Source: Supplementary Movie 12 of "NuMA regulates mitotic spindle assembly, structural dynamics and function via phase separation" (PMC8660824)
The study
The authors work with cultured human cells in which NuMA, a large spindle-associated protein, can be tagged, mutated or degraded on demand. They test how it behaves in mitosis and what it does for the spindle and other spindle proteins, including Kif2A, a kinesin-13 that depolymerises microtubules.

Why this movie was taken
It is the control, with NuMA present, for a companion movie of NuMA-depleted cells. The cells are human HCT116 NuMA-mACF cells, whose own NuMA carries mClover, not treated to degrade it and transfected with RFP-Kif2A. Four panels show the same field: top left, microtubules (SiR-tubulin, purple); top right, NuMA-mClover (green); bottom left, RFP-Kif2A (red); bottom right, merge. Live confocal imaging around nuclear envelope breakdown, one image about every 2 min; the printed clock (h:min:s) runs from 0 to about 31 min 39 s. Scale bar 10 µm.

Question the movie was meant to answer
Where are Kif2A, NuMA and microtubules as a cell enters and goes through mitosis, and how do their distributions compare over time?

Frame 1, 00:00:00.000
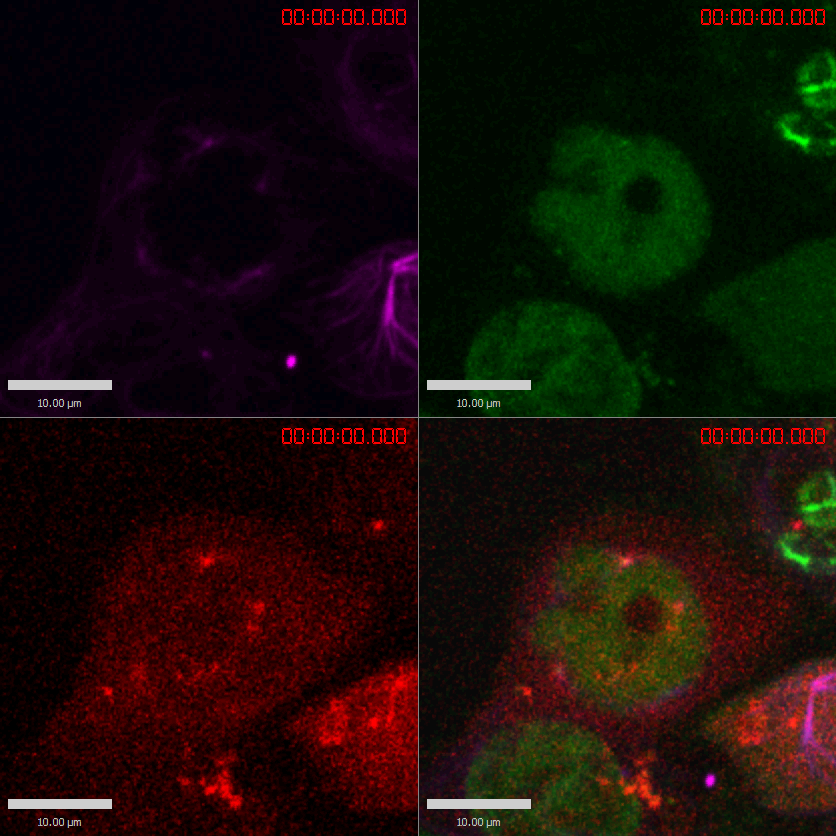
A mitotic spindle needs minus ends gathered at its poles and microtubules that turn over. NuMA helps focus minus ends, in part by working with dynein, while Kif2A, a kinesin-13, removes tubulin from microtubule ends and in other work concentrates at centrosomes and poles. In interphase the nuclear envelope keeps NuMA away from cytoplasmic microtubules, so envelope breakdown is what lets the two meet. This control, with NuMA present, asks whether Kif2A and NuMA then occupy the same part of the spindle, and in what order they arrive.

The central cell has not yet broken down its envelope. NuMA-mClover fills its lobed nucleus and spares a round nucleolus, while SiR-tubulin stays outside, in a sparse network around the nucleus. RFP-Kif2A is diffuse through the cell, with brighter foci. Three at the nuclear edge coincide with small tubulin foci; the two richest in Kif2A, about 7 µm apart, are probably the separating centrosomes of a cell in late G2 or prophase, though the third has as much tubulin as one of them, so the assignment is not secure. Kif2A is therefore already at small microtubule foci while NuMA is still nuclear. Other Kif2A clumps lack tubulin and may be aggregates of the expressed protein. The neighbour with thick microtubule bundles has more Kif2A and diffuse NuMA with no clear nuclear boundary; its stage is uncertain.

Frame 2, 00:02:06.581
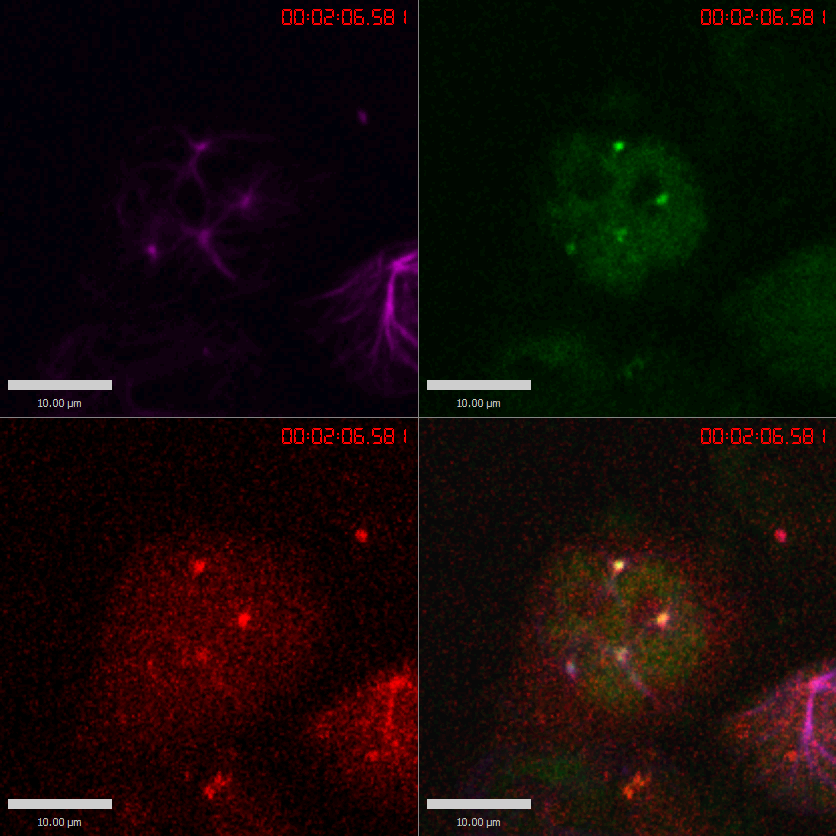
The nuclear envelope has probably broken down within these two minutes, letting NuMA reach microtubule minus ends. Tubulin fibres now cross the former nuclear region, and NuMA-mClover, previously even in the nucleus, is concentrated at four microtubule foci while a dimmer pool still lingers around them. In other mammalian cells NuMA binds minus ends without dynein and then recruits dynactin there (PMC5706958), so direct binding fits such quick gathering, with dynein perhaps helping. NuMA may also condense by itself: in this study's companion movie of a nocodazole-treated cell, it forms many foci as it leaves its even nuclear pattern, although spindle microtubules are absent. The focal plane also shifted, since neighbouring nuclei faded, so some fibres could overlie the nucleus, but that would not explain NuMA at the foci.

Kif2A is present at all four foci, in graded amounts. The two that held most Kif2A before are still its brightest sites, about 7 µm apart, and also have the most NuMA, which supports their being centrosomes. The focus in the middle of the former nucleus has clear Kif2A as well, and the outer one, which already had some Kif2A and tubulin at the nuclear edge, has least. Those two may be minus-end clusters away from centrosomes, although extra centrosomes remain possible.

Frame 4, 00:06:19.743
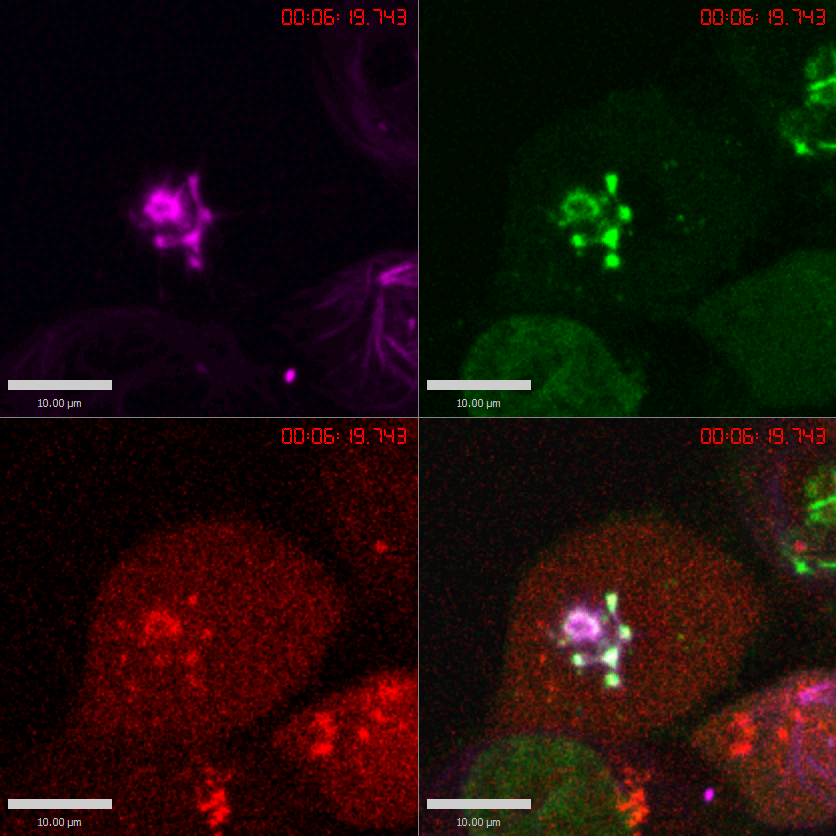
The cell is gathering its microtubules into one compact, multi-focal array, now that NuMA can reach minus ends. The pool left in the nuclear region dwindled within about four minutes while the foci brightened, which supports envelope breakdown. As it dwindled, small NuMA puncta without tubulin appeared in the former nuclear area and around it by about 4 min, probably self-assembled NuMA not yet gathered onto microtubules. Five larger NuMA foci, joined by short microtubule strands, now lie beside a ring roughly 3 to 4 µm across that carries NuMA and strong tubulin. The ring may be an aster or spindle pole seen end-on; it was first seen about two minutes ago, when the focal plane also shifted, so it may not be new.

Three foci rich in Kif2A drew together step by step: every distance between them fell by 35 to 50% (the two brightest from about 7 to 3.5 µm), or roughly 0.7 µm per minute. Clustering by NuMA and dynein could do this; tilting alone would be less likely to shorten all three. Kif2A is now also strong on the ring, as bright there as on the foci, whereas NuMA is strongest on the foci. The proteins thus share these sites in different proportions, and because Kif2A no longer singles out two foci, my centrosome assignment is less secure.

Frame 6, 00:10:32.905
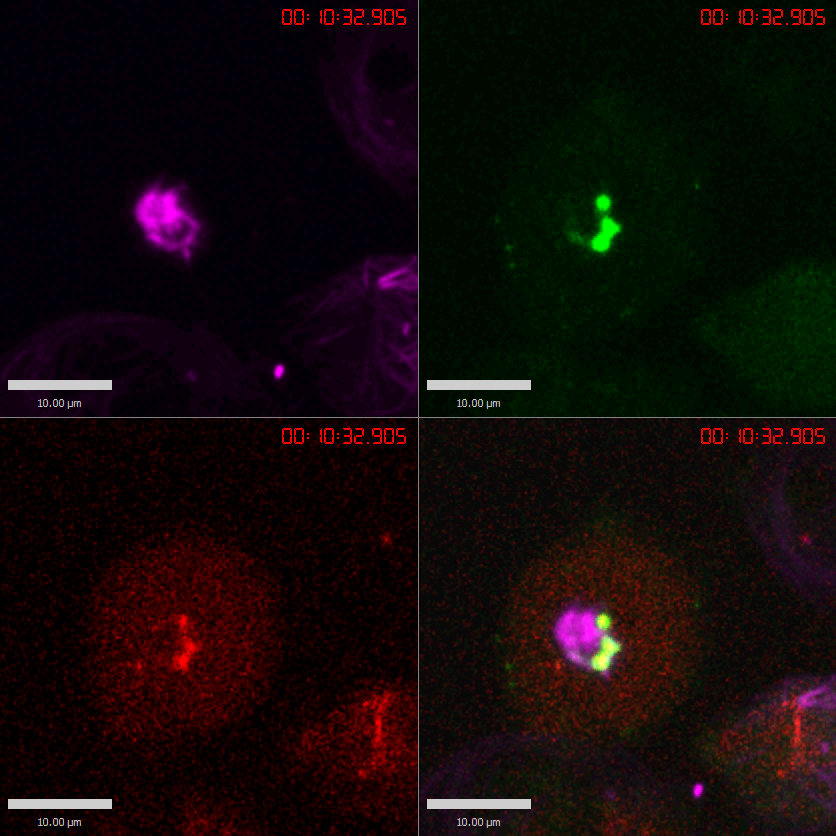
The cell is packing its foci and microtubules still more tightly. By 8 min 26 s, when all three channels sampled a similar depth, the scattered NuMA foci had closed in around the ring and the microtubules formed a dense mass with a looser loop beside it. Kif2A was then enriched across the array, most on the tubulin-rich ring and less on the NuMA foci.

In the present frame NuMA-mClover fills a few large foci, one of them lobed as if smaller ones had merged, and RFP-Kif2A stands out on the same foci. Merging fits minus-end clustering by NuMA and dynein, and also coalescence of NuMA itself, which in this study's nocodazole-treated cells forms droplets that fuse. NuMA and Kif2A were, however, recorded at a different depth from tubulin: neighbouring nuclei vanished and the cell's Kif2A outline shrank, while neighbouring microtubules did not change. The offset between the foci and the tubulin mass is therefore not evidence that the cell has sorted them apart, and the ring's NuMA is probably only out of the section.

NuMA and Kif2A can be compared with each other here, since both shifted, and they match closely at these foci. That does not show that NuMA recruits Kif2A. No opposite pole is visible, so bipolarity remains unproven.

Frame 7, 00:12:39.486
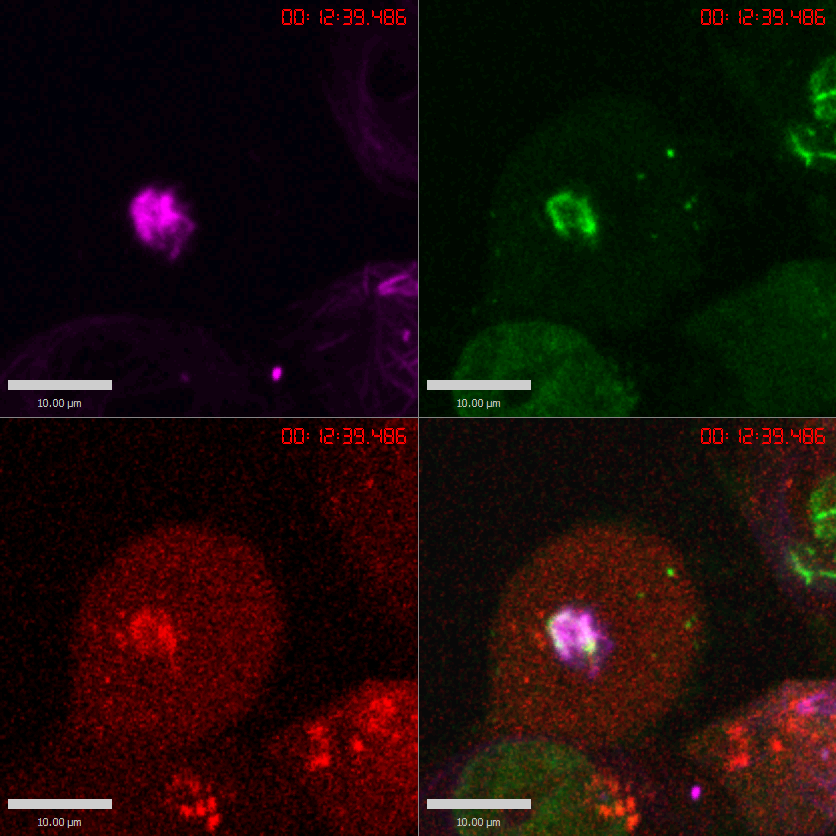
The central cell still has a single compact microtubule array, and NuMA appears as an open ring about 5 µm across along the margin of the tubulin mass. The ring was already present at 6 and 8 min; what has changed since then is that the separate bright foci beside it are no longer resolved, and the ring is brightest on the side where they lay. They have probably been drawn into the ring, although some may lie outside the section, because NuMA and Kif2A have returned to a depth like that of 8 min: neighbouring nuclei reappear and the cell outlined by Kif2A enlarges. Minus ends arranged around a pole seen nearly end-on could produce the ring, but no second pole is visible.

RFP-Kif2A is enriched two- to threefold over the cytoplasm across the array, including the ring's NuMA-poor centre, and trails along a tubulin-rich extension. With the channels again at similar depths, its distribution follows both NuMA and tubulin, so some Kif2A is probably on spindle microtubules as well as near minus ends.

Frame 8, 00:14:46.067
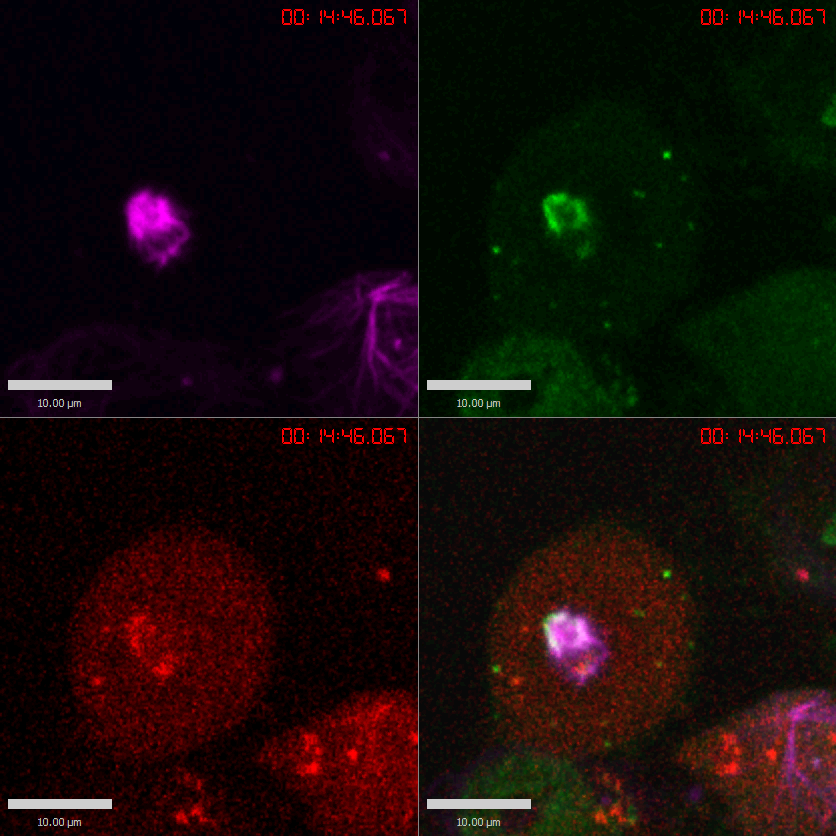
The central cell's array has two distinguishable parts, a dense tubulin body and the looser lattice that has flanked it since about 8 min, and the lattice now carries its own focus, a possible hint of a second pole. A bipolar spindle is still not visible. NuMA-mClover forms a more closed ring about 4 µm across around the dense body, and a much fainter NuMA patch marks the lattice. A tilted spindle, with its second pole mostly out of the section, could look like this, but so could a smaller cluster of minus ends that has not merged. The neighbours also changed appearance, so the plane may have shifted.

RFP-Kif2A has resolved from broad enrichment into an arc along one side of the ring and a compact focus at the faint NuMA patch, roughly 4 µm apart. The two proteins therefore share sites but in different proportions: Kif2A is at least as strong at the patch as on the arc, whereas NuMA strongly favours the ring. Kif2A therefore does not simply scale with NuMA here. The Kif2A focus could be a centrosome; an aggregate is less likely because NuMA and tubulin are there too.

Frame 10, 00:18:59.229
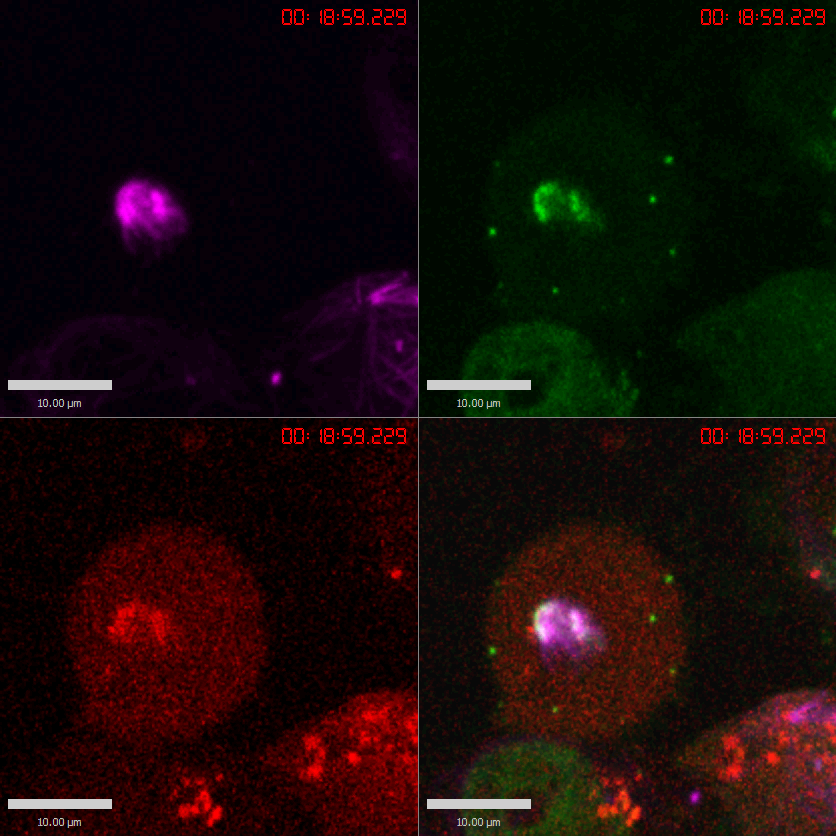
The central cell's microtubules now look more like one half-spindle: a dense cap from which fibres splay toward the cell interior, with NuMA confined to the cap, where minus ends would be expected. The NuMA ring opened within about two minutes and is now an arch with two unequal limbs, while the fibres beyond it carry little NuMA. A spindle pole tilting out of an end-on view would produce this; a pole still being focused is also possible.

RFP-Kif2A has taken up a similar arch over the same four minutes, two- to threefold above its cytoplasmic pool, with one small spot just outside the NuMA limb. Its pattern now follows NuMA more closely than it follows tubulin, because the splayed fibres carry little of either protein. Kif2A is thus enriched near the pole, though co-localisation does not show recruitment.

The separate Kif2A focus with faint NuMA is gone, so my hint of a second pole is weaker: it may have joined the arch's tapering limb or left the section. Bipolarity remains unproven.

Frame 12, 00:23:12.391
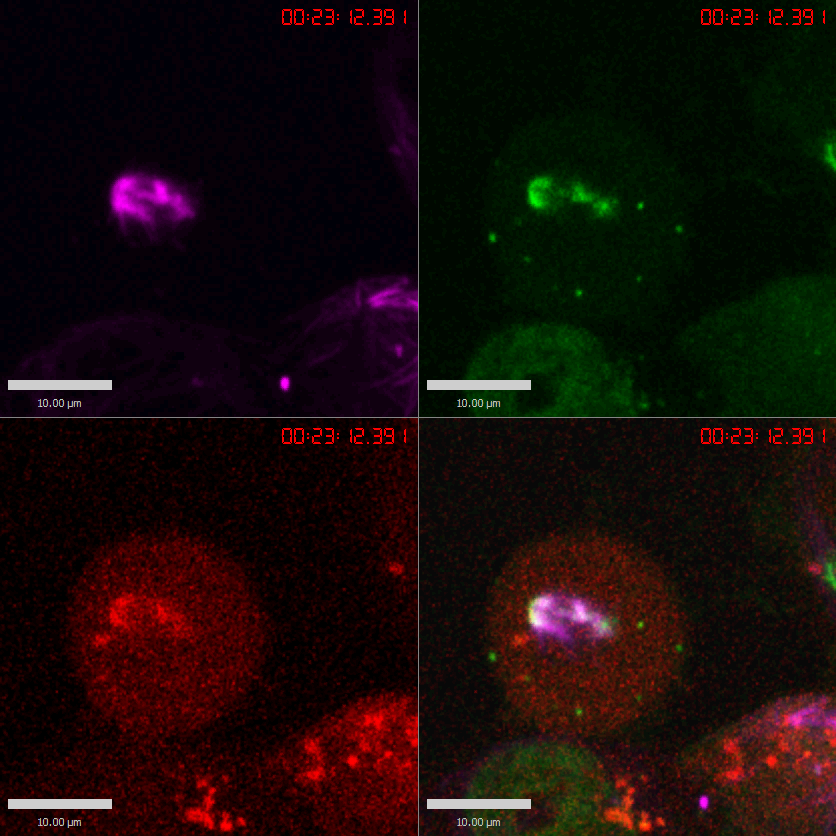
The central cell's microtubules are drawing out into a longer array with separate minus-end clusters, so the single half-spindle I favoured now looks too simple. By about 21 min, the arch's tapering limb had gained a bright NuMA focus. NuMA now forms a C-shaped cap at one end and a looser cluster about 6 µm away at the other, with a third cluster between them, joined by tubulin. Neighbouring cells changed little, so refocusing alone is a less likely cause.

Motors pushing two poles apart could produce this, but NuMA persists between the ends and fibres still splay mainly to one side. A broad, incompletely focused pole seen obliquely remains possible.

RFP-Kif2A follows the same overall curve and tracks NuMA closely, strongest at the cap and weaker toward the far cluster, with a somewhat shallower fall. The Kif2A spot outside the cap has separated from it and lacks NuMA and tubulin, so it is probably an aggregate. Conversely, scattered cytoplasmic NuMA puncta hold little Kif2A or tubulin. They are probably assemblies of NuMA alone, like the foci NuMA forms in this study's nocodazole-treated cell; a local rise in NuMA does not by itself concentrate Kif2A strongly there.

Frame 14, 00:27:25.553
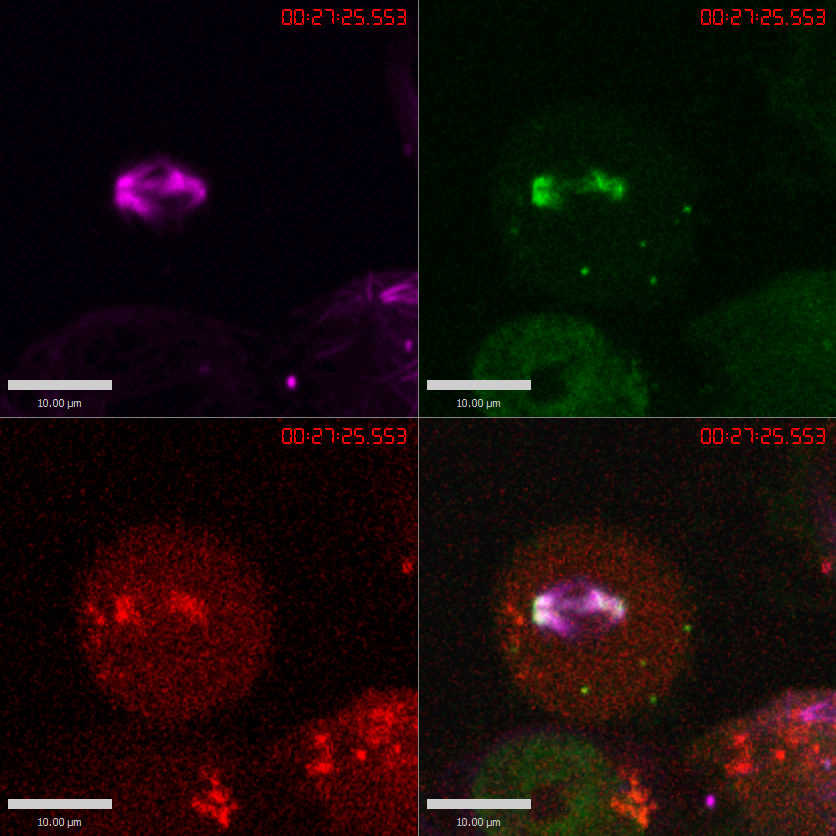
The central cell now has a bipolar spindle, so the oblique single-pole reading I kept open last time is unlikely. SiR-tubulin fibres that splayed to one side now bow between two ends and converge on both. The array was already more than 8 µm long and barely lengthened over these four minutes, so it became bipolar mainly by reorganising: the NuMA cluster in the middle moved from about 4 to 6 µm from the compact pole, toward the far end, leaving the middle poor in NuMA, and the fibres closed around the far end. Dynein and NuMA gathering minus ends at each pole could do this, although some rotation into the plane may contribute. The far pole's NuMA still extends inward as two clusters, so focusing is probably incomplete, as in prometaphase; chromosomes are unlabelled.

RFP-Kif2A has also split from one curve into two patches overlapping the NuMA at the poles, with little between. Kif2A is similar at both poles while NuMA is somewhat stronger at the compact one. The Kif2A clumps near the cell edge and the cytoplasmic NuMA puncta each hold little of the other protein.

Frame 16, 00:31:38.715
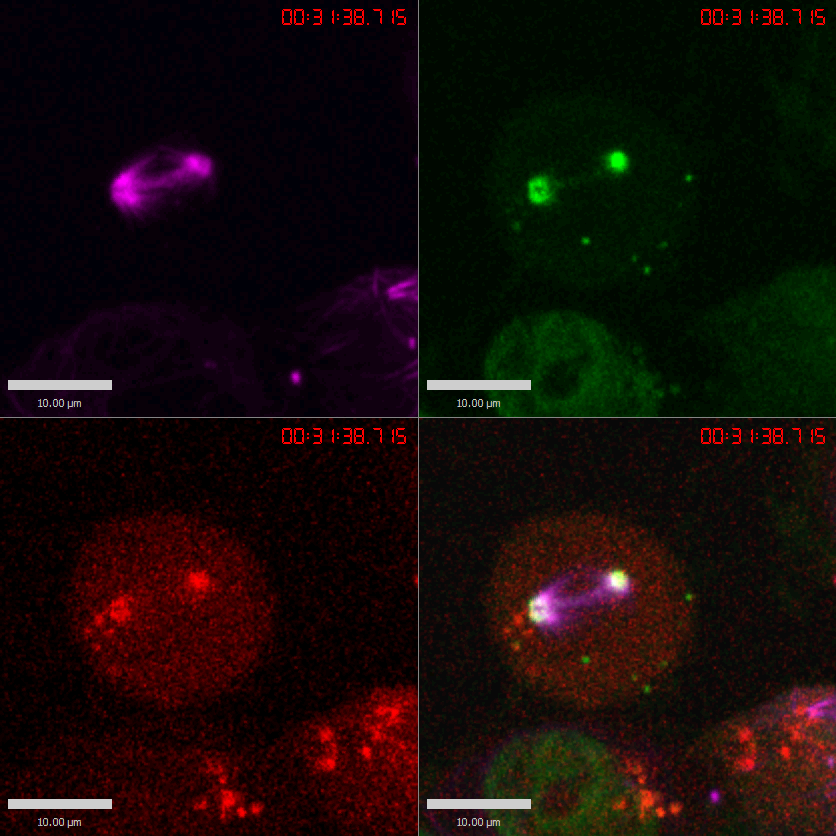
The bipolar spindle has finished focusing its far pole. That pole's NuMA, which trailed inward, drew into a compact cluster within about two minutes, then tightened to a spot roughly 2 µm across with the brighter peak, although the total at the other pole is at least similar. NuMA between the poles faded to a thin thread, as expected if dynein and NuMA sweep minus ends poleward. The NuMA centres moved from about 6 to 8 µm apart as the inward tail was gathered, the microtubule array lengthened from about 9 to 10 µm, and the axis turned by roughly 15°, so modest pole separation or tilting may also contribute. Chromosomes are unlabelled and the poles are not pulling far apart, so late prometaphase or metaphase is likely.

RFP-Kif2A condensed at the far pole alongside NuMA, and its two spots now match the NuMA poles. At the other pole, NuMA rings a dim centre, probably the centrosome; Kif2A is no stronger in that centre than on the rim and may dip there too, though it is noisy. Kif2A clumps beside this pole and most NuMA puncta remain separate. With NuMA present, both proteins thus concentrate at focused poles; this cell alone cannot show whether Kif2A depends on NuMA.

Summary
A human cell builds a bipolar spindle by gathering microtubule minus ends into poles. In other work NuMA binds minus ends and brings dynein there to cluster them (PMC5706958), while Kif2A is a pole-localised enzyme that trims minus ends (PMC10450741). At 0 min NuMA was confined to the nucleus, and Kif2A was diffuse with brighter spots at small microtubule foci, two of them probable centrosomes. By about 2 min the envelope had probably broken down, and NuMA concentrated on four microtubule foci. By 6 min the foci had drawn together into a compact array beside a ring. It stayed compact to about 19 min, with NuMA in rings or arches; the apparent parting of NuMA and tubulin at 10.5 min was a depth mismatch between channels. NuMA then formed further clusters (21–23 min), and the array became bipolar by 27 min, mainly by reorganising. By 31 min 39 s both poles were focused about 8 µm apart, with NuMA and Kif2A on each. The cell was probably in late prometaphase or metaphase; chromosomes are unlabelled, and anaphase was not seen.

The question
The movie answers this partly. At 0 min Kif2A sits at microtubule foci while NuMA is still nuclear. From 2 min they share the foci in unequal proportions: at 6 min Kif2A is strong on the tubulin-rich ring, NuMA on the separate foci. From about 17 min, and closely by 30–32 min, Kif2A follows NuMA better than it follows tubulin, and both end at the poles with little between. Kif2A keeps a large cytoplasmic pool throughout. The early order is less certain because the centrosomes are unmarked, Kif2A is noisy and may clump when overexpressed, and one cell in one shifting plane was followed. Shared location does not show that NuMA recruits Kif2A. In the companion movie without NuMA, Kif2A still concentrates on microtubules and follows tubulin, but the array stays a rosette or ring for 57 min and no two focused poles are seen. Kif2A therefore does not need NuMA to bind the array; whether NuMA helps hold it at poles cannot be settled from one cell of each kind.

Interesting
First, three Kif2A-rich foci drew together, the brightest two from about 7 to 3.5 µm, before a bipolar spindle appeared. Minus-end clustering may briefly outweigh centrosome separation. All three distances shortened, which makes tilting alone less likely (moderate confidence). Z-stacks with a centrin marker, with and without dynein inhibition, would test this.

Second, at one final pole NuMA rings a dim centre, and Kif2A does not clearly fill it. Both may sit on minus ends around the centrosome rather than on it. The NuMA ring is convincing, the Kif2A pattern tentative; super-resolution imaging with a pericentrin or centrin marker would test it.

Third, NuMA puncta without tubulin appear by 4 min as the nuclear pool disperses and persist in the mitotic cytoplasm with little Kif2A. They are probably self-assembled NuMA droplets: in this study's nocodazole-treated cells NuMA forms foci without spindle microtubules, and such foci fuse. Some near the cell edge could instead be cortical patches. Faster imaging with a membrane marker and photobleaching could separate these, and untagged cells stained for NuMA would exclude a tag effect.

